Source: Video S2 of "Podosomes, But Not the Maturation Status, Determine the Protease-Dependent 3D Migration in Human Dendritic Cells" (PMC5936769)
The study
The authors differentiate dendritic cells from human blood monocytes, place them on thick layers of porous or dense extracellular matrix in transwell inserts, and test how matrix architecture, maturation state, podosomes (actin-rich adhesion structures), inhibitors and chemokines relate to their 3D migration.

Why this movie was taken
It is the live recording of immature dendritic cells seeded on top of Matrigel, a dense matrix of mixed proteins rich in laminin and collagen IV. No drug or chemokine is mentioned for this movie. The image is greyscale transmitted light, with no fluorescent marker, from an inverted video microscope with a 10x objective. Two panels show two focal planes: left, the matrix surface (z = 0 µm); right, 300 µm below the surface (z = -300 µm). Images were taken every 10 min for 13.5 h; the clock at bottom right reads hours:minutes. No scale bar is visible. Objects outside a focal plane look blurred.

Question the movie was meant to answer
What do the cells do over time at the surface and at depth in this matrix, and what shapes do they have?

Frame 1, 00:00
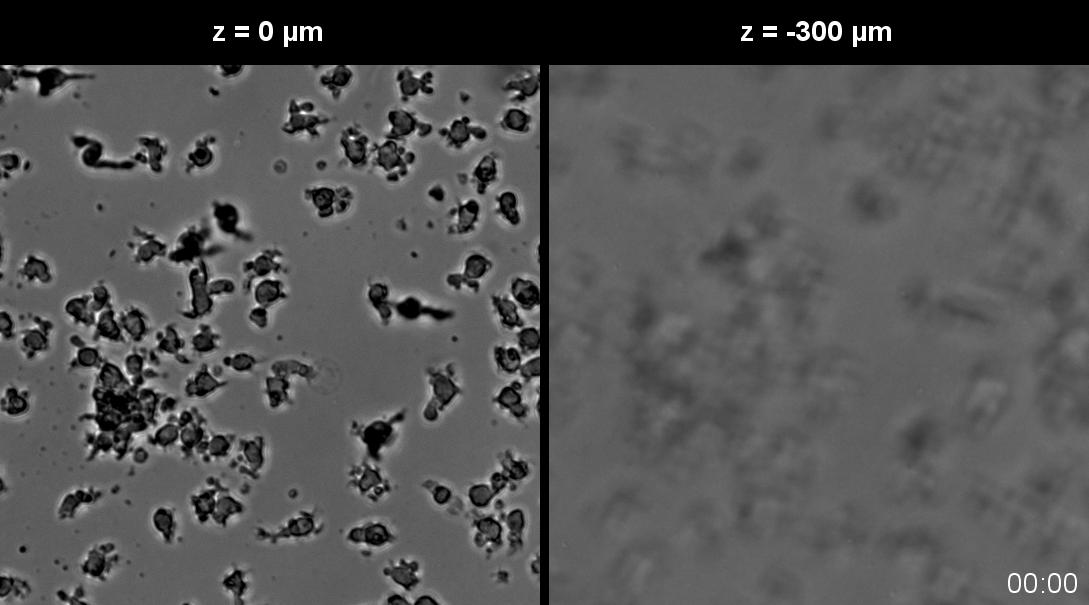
Human monocyte-derived dendritic cells, still immature and so at the stage of sampling tissue for antigen, sit on Matrigel, a dense mesh of laminin and collagen IV that resembles basement membrane. In other work, leukocytes cross porous matrices in an amoeboid way, squeezing through gaps with actomyosin contraction and little adhesion. Where pores are too small, macrophages switch to an elongated, protrusive, mesenchymal mode that needs proteases and involves podosomes (PMC4594015). The movie asks whether immature dendritic cells can enter this matrix, and with what shape.

At the start, nearly the whole population is at the surface: dozens of cells are sharp there, whereas the plane 300 µm down holds only blurred shadows, cast by cells above, and no cell in focus. Most cells have a compact body with several short, blunt lobes pointing in different directions, which suggests active protrusion without a settled front and rear. A handful are already elongated with one or two long processes and look dark and blurred. In a z-series of the same cell type in Matrigel, cells look dark when they lie below the focal plane and bright when they lie above it, so these few have probably already sunk a little into the gel. Many cells are separate, but some are packed into a dense cluster. One frame cannot show movement, adhesion or matrix degradation, and podosomes are not resolved here.

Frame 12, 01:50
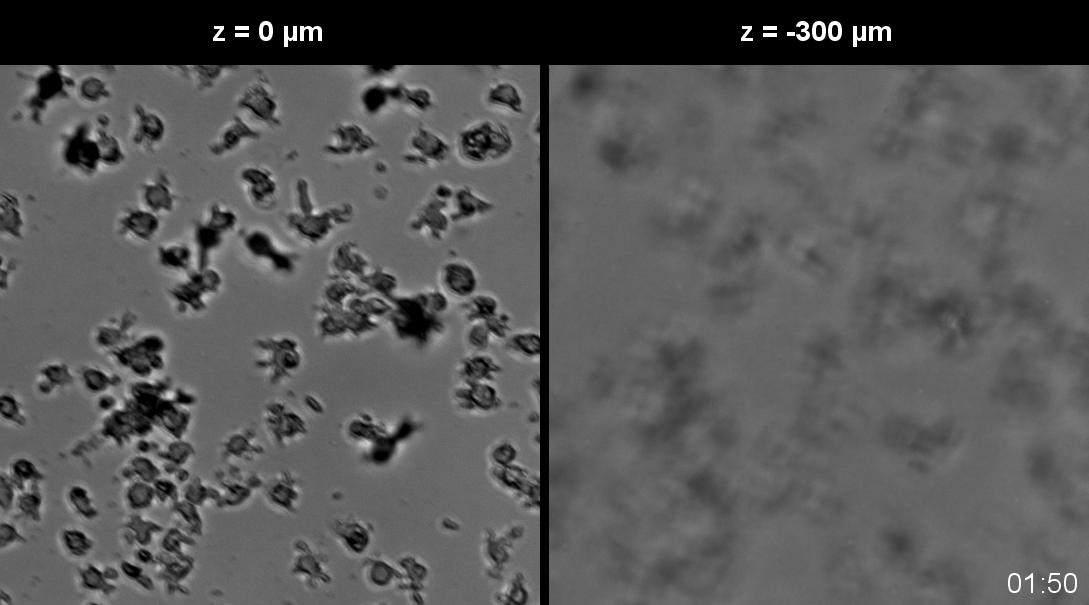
The immature dendritic cells are splitting into two behaviours: most keep rearranging on top of the Matrigel, while a few dark, elongated cells hold their ground. The lobed surface cells change outline and neighbours so much that few can be followed from one 10 min image to the next. They gather into groups and disperse, and a new group now lies against one of the dark cells. Their short lobes come and go without a lasting front, which fits weakly attached, amoeboid-like movement, although passive drift may contribute.

Several dark cells remain close to their starting places while extending, bending and withdrawing thick processes. They are probably gripped by the matrix, perhaps just beneath its surface, and pulling or probing in a mesenchymal-like way; entry and proteolysis are not shown. Their number has not clearly grown.

No cell is in focus 300 µm down. The shadows there roughly match cell groups above, supporting the earlier reading.

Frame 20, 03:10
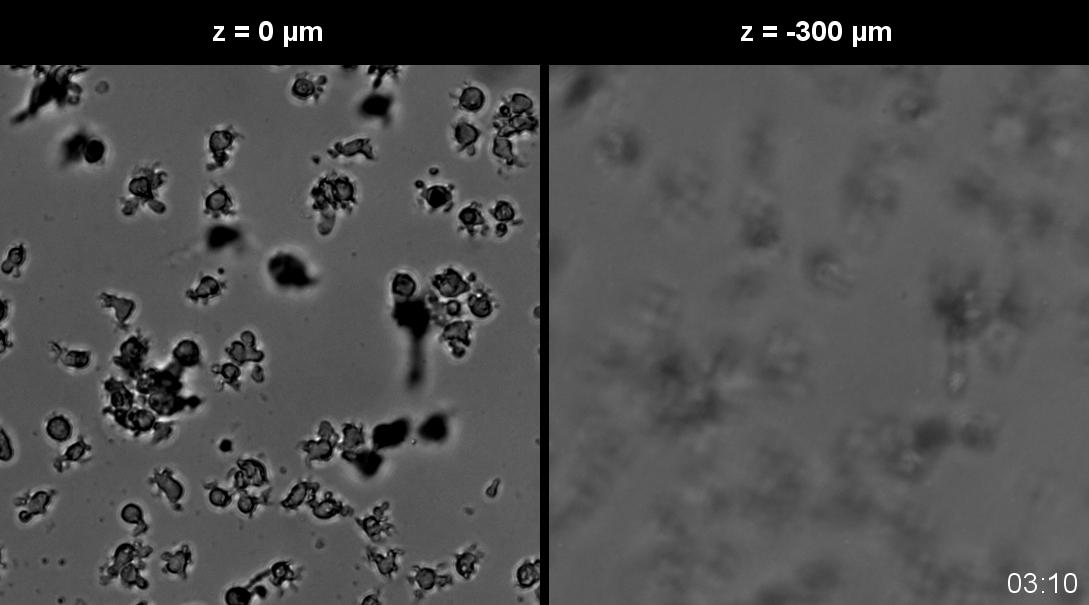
A few immature dendritic cells now seem to be working their way out of the surface plane and down into the Matrigel, while the lobed majority stays on it. The dark cells have stayed near their earlier sites but several have lost sharp edges, as bodies below the focal plane do. One beside a surface group put out a long, thick process, which shortened or left focus and is long again now. Another extended a forked process, then became a compact, blurred body. This repeated reaching and shortening with little net travel fits a mesenchymal-like cell probing and pulling on a dense mesh. Where one branched dark cell lay, there are now about three dark bodies, so more cells may be entering, although overlapping cells could have come apart.

The long-process cell is the first to leave a mark at depth. At 300 µm a bright, refractile streak appeared beneath it from about 02:30, was strongest at 02:50 and is faint again now; a brighter spot also came and went under the dark bodies next to it. Elsewhere the shadows still only mirror cells above. A cell focuses light this way when it lies somewhat above the plane viewed, so part of this group has probably descended well below the surface without reaching 300 µm.

Surface cells still regroup within 10 min, with short lobes and no stable front.

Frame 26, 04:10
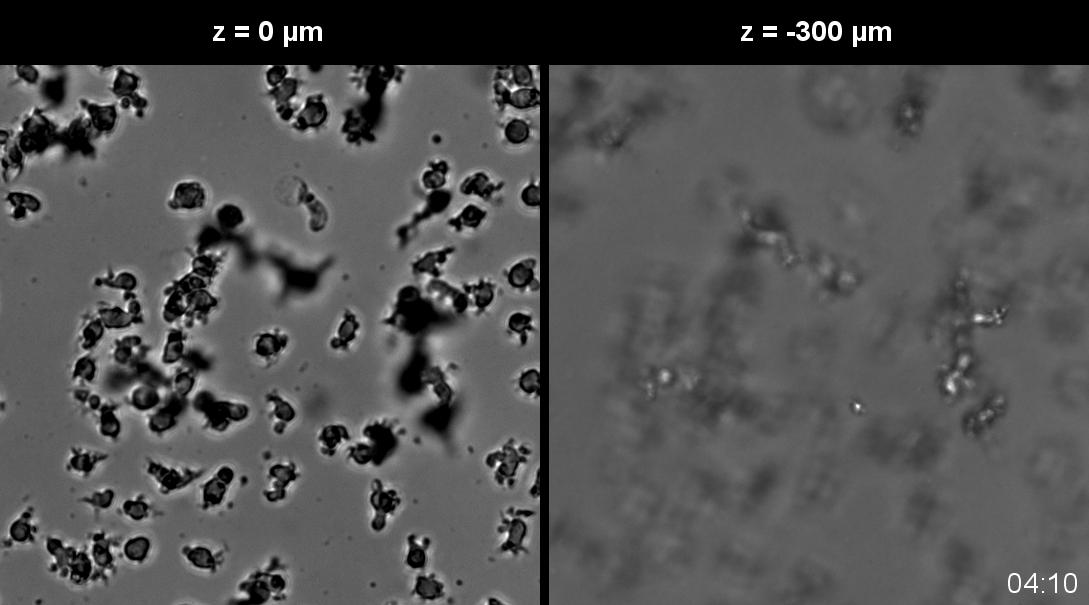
Some immature dendritic cells now appear to be deep in the Matrigel: this is the strongest sign of 3D entry so far. At 300 µm the faint refractile streak has given way to small bright bodies and short branched structures beneath the dark cells, sharpening from about 03:40 below the one with the long process and then below others and the big cluster. A separate bright spot lies under only a faint surface shadow, which favours a real cell at depth. Light focused by cells still somewhat above this plane could explain part of this.

The dark cells now form blurred, branched, partly connected files, and the long process has become a chain of bodies. My earlier "process" was therefore probably, at least in part, cells heading downward. Followers may share a path, as macrophages do in dense matrices, where they ingest and compact the mesh to create paths (PMC4594015), but no path is visible.

Surface cells remain lobed and restless, and the dense cluster has loosened. One pale cell with a balloon-like swelling has stayed put and is probably dying.

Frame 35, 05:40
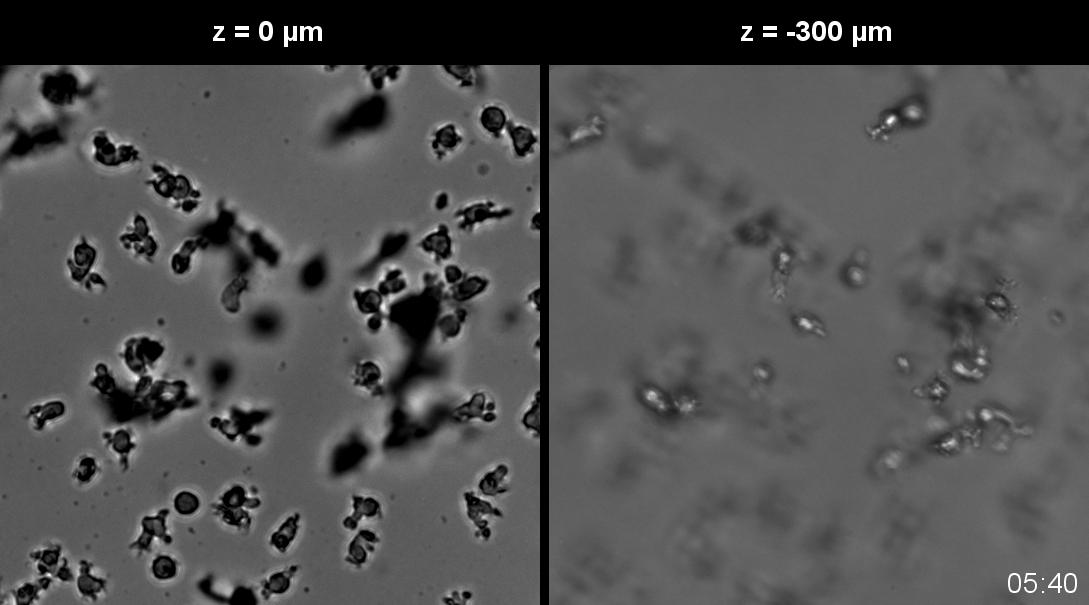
Immature dendritic cells are now almost certainly inside the Matrigel, and some have left the shared files to continue singly. The long chain broke into separate bodies within about half an hour, and since about 05:00 isolated spindle-shaped or oval cells have spread out beyond it. Each has a matching body in the deep plane. The faintest and most blurred of them at the surface is among the sharpest at 300 µm, a compact spindle, which makes light focused by shallower cells a weaker explanation. Others visible in both planes probably lie between them, so exact depths remain uncertain.

Deep cells are mostly elongated, some with a tapered end, and move slowly, while larger groups persist at the entry sites. This fits mesenchymal-like migration, perhaps with later cells reusing openings made by the first; proteolysis is not visible.

Meanwhile the crowd on top has thinned: cells in focus there cover about a third less of the surface than at 04:10. Descent probably explains part of this, although packing into groups or drift out of view could also contribute. The remaining cells stay lobed and restless, and a pale cell, probably the dying one, has shifted too, supporting some passive drift there.

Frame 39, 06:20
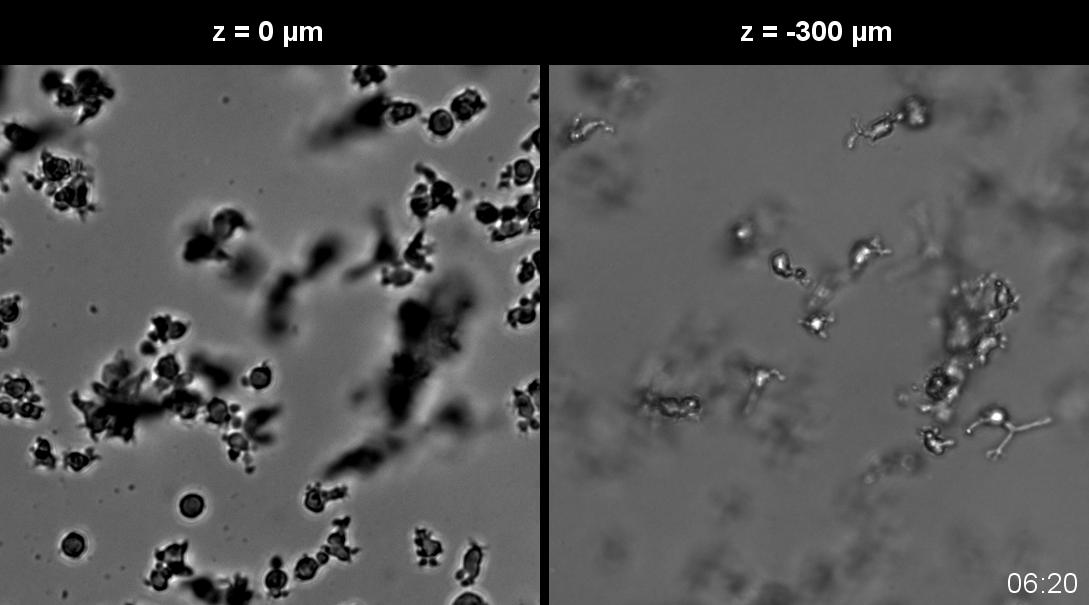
Immature dendritic cells are now clearly living and probing deep inside the Matrigel: at 300 µm several show crisp bodies and fine branches, which light focused by shallower cells would hardly produce. One cell has held a long, Y-shaped process for about half an hour while its body barely moved, whereas surface lobes rearrange within 10 min. This suggests anchored mesenchymal-like probing, with branches perhaps testing the mesh before the body follows; adhesions and proteolysis remain unseen.

An isolated spindle became star-shaped almost in place, and an oval cell shifted slightly and gained a forked tip. My "mostly elongated" description was therefore too narrow: deep cells alternate between elongated, branched and compact shapes.

Beneath the site where the long-process cell first went down, deep bodies have sharpened into a crowded file as many cells above it lost focus. More cells have probably descended along this route, supporting shared entry without proving a tunnel. Many surface cells stay lobed and regroup, so entry remains uneven.

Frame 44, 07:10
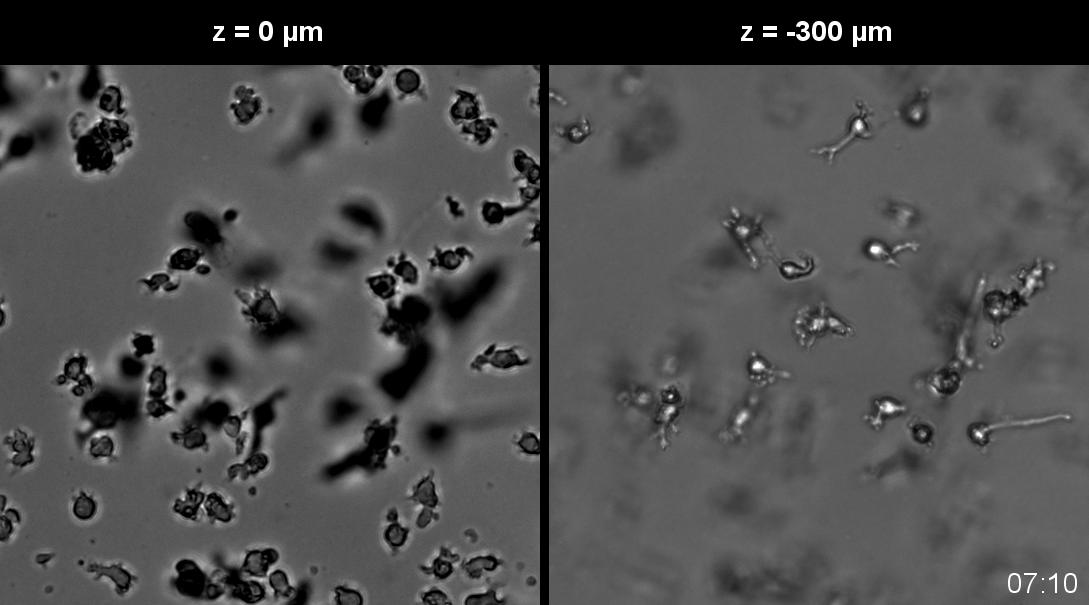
The immature dendritic cells in the Matrigel are dispersing from their shared entry file, often by reaching before the body moves. From the crowded file under the first entry site, one cell extended sideways at about 06:40; within 20 min it lay apart, then became compact with short lobes. This fits a mesenchymal-like cycle of extending, gripping and pulling up the body, though adhesions are not visible.

Reaching does not always produce travel. The Y-shaped cell lost one branch and has kept a single, very long process for about 30 min, while its body shifted slightly away from it. My idea that branches test the mesh ahead of the body is therefore unproven here: this process could be a trailing tail.

Entry probably continues: a forked cell near the surface has blurred into a crescent, while a faint matching body has appeared at 300 µm. Many cells still remain on top, short-lobed and rapidly regrouping.

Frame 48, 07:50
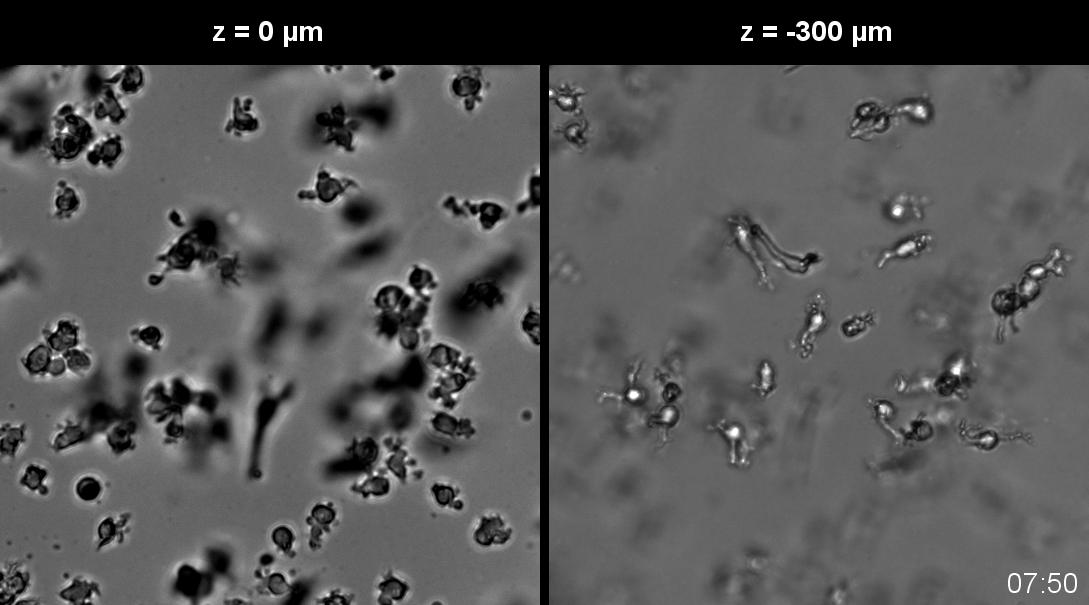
The immature dendritic cells deep in the Matrigel are moving by trial and error, with some reaches moving the body and others taken back. One cell shifted by about a body length toward its short forked process, mostly within the first 10 to 20 min, then stayed spindle-shaped, which fits pulling on a leading process. The cell with the very long process instead withdrew it within 20 min, with little body movement, then put out branches in both directions. The process probably lost its grip and was reeled in by actomyosin contraction. With so little travel, a trailing tail now seems less likely.

A star-shaped body below the central shadow separated into a spindle and a small oval cell as that shadow also split in two. It was probably two overlapping cells, since monocyte-derived dendritic cells rarely divide. Two other deep cells came together, at least in projection.

The cell under the former crescent has sharpened slightly at 300 µm, supporting continued descent. At the surface, one forked elongated cell has held its place for 40 min while lobed neighbours keep regrouping.

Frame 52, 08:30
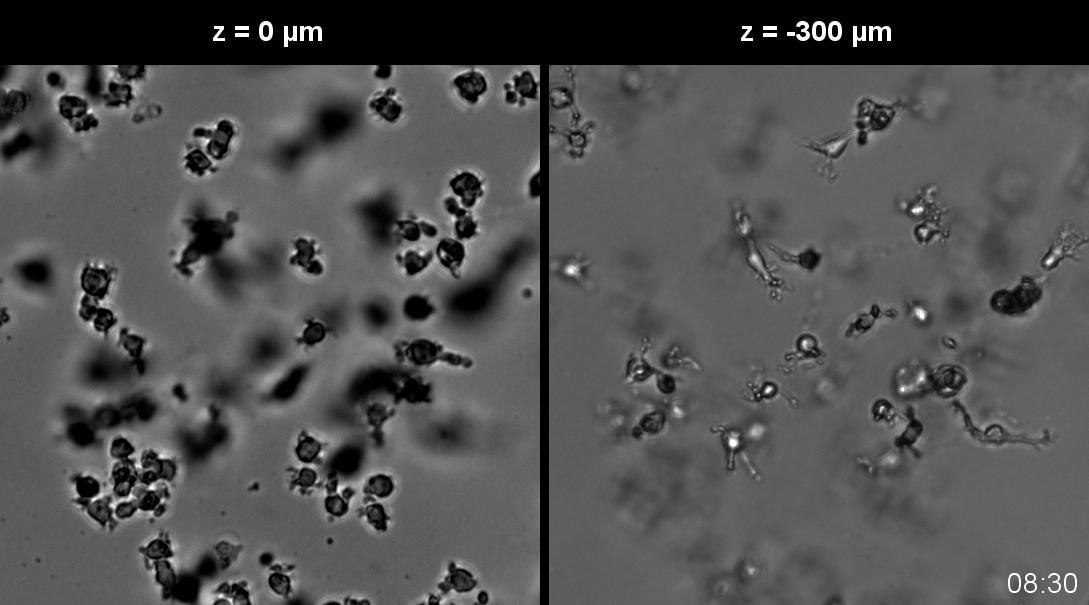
The immature dendritic cells in the Matrigel are completing the reach-then-move cycle more clearly. At the edge of one deep pair, a long forked process appeared within 10 min and was held for about 20 min; by 08:30 a separate spindle-shaped body with a forked front lay along its path. This fits slow anchoring followed by faster actomyosin pulling of the body, although two cells that overlapped may also simply have separated.

A pair of arms joined in a sharp V behaved similarly. The far tip of one arm thickened into a compact body while its thin connection shrank to a stub, so that outline probably contained two cells. The body is dark and out of focus, so it has probably been pulled to below 300 µm. Other deep spindles rounded up with short branches almost in place, and one stretched into a long bipolar shape.

The forked cell near the surface withdrew its long unforked end within 10 min, shifted toward its fork and blurred. Its fork was therefore probably the front, perhaps leading it downward. Cells on top keep regrouping.

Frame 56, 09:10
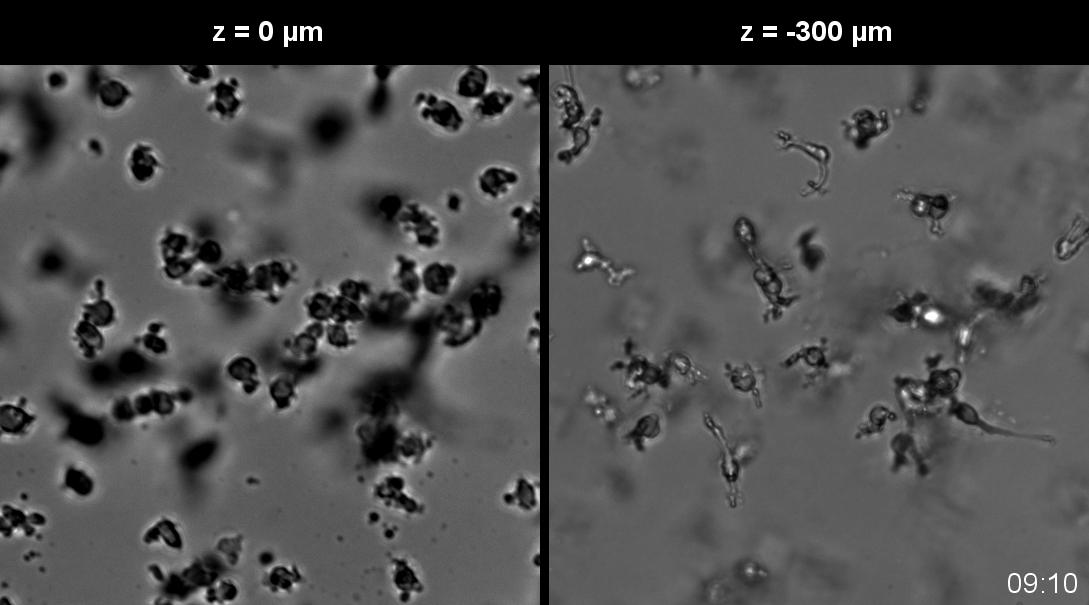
The immature dendritic cells have begun to pass beyond 300 µm, and those at that depth keep pulling their bodies along. Over the last 40 min many more bodies there have turned from bright or sharp to dark and defocused, as cells below the focal plane appear, and the area they darken has nearly doubled. A bright, blurred cell meanwhile sharpened into a branched spindle, as if arriving from above.

A long process does not reliably mark the front. In the bipolar cell beside the deep group, the far tip stayed almost in place while the body slid steadily about a body length back toward the group. The process lost its branches and tapered into a smooth strand, probably a tail still gripped by the matrix while the opposite end pulled. Another cell resolved from a star into a long two-ended spindle by 08:50; its body then moved about one cell diameter toward one end, mostly within 10 min, while the process behind it stretched out, another held tail. The recently separated forked cell stretched its process, then bent with branches at both ends, so its fork has not yet proved a lasting front.

On top, a cluster of lobed cells seems to have travelled together across the surface; drift could explain this if it is the same cluster.

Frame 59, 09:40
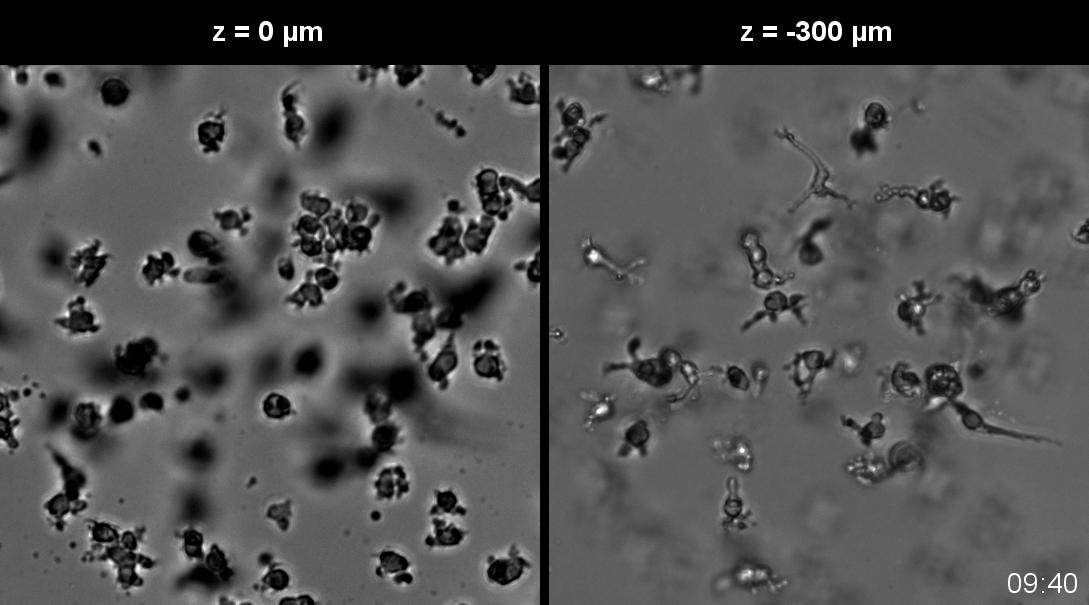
The immature dendritic cells deep in the Matrigel are switching between stretching against a held end and letting it go. The bent cell kept its forked far tip almost in place while its body shifted the other way, and a three-pronged end spread out ahead of it over the last 20 min. The fork therefore probably acted as a rear anchor, as in mesenchymal-like movement. One long two-ended spindle did the reverse, drawing in one process and moving about a body length toward its other end, so any opposing anchors had probably become unequal. The cell with the smooth strand has paused and still holds it.

A long outline that appeared to join two bodies broke up within 10 min and now shows a spindle beside a branched cell, so it probably contained at least two cells.

On top, lobed cells packed into a larger cluster by 09:30 and have already begun to loosen, again suggesting weak, short-lived contacts.

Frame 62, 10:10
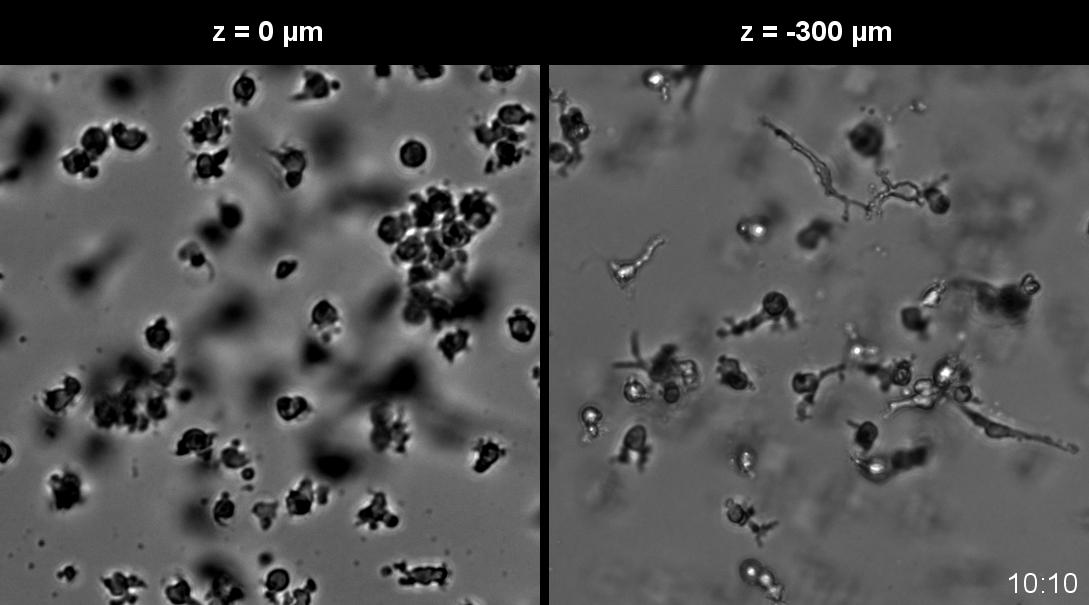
The dendritic cells deep in the Matrigel are proving able to reverse or change direction, so a process can apparently switch role instead of staying front or tail. The cell with the smooth strand left its pause by 10:00: its body stretched out and slid away from the group toward the strand, while the tip advanced too. The strand I called a probable tail is therefore now acting as a front. Far from it, an isolated small cell moved about a body length toward its fork, then held a single process in a new direction, as if one branch had been kept and regripped while the other was lost.

The three-pronged cell's body barely moved, but its far tip crept outward, which weakens my rear-anchor reading. One prong now meets a neighbour's branched process, at least in projection; contact or signalling cannot be judged.

On top, lobed cells thinned into a loose chain, then packed into a larger cluster by 10:10, so their regrouping remains much faster than deep movement.

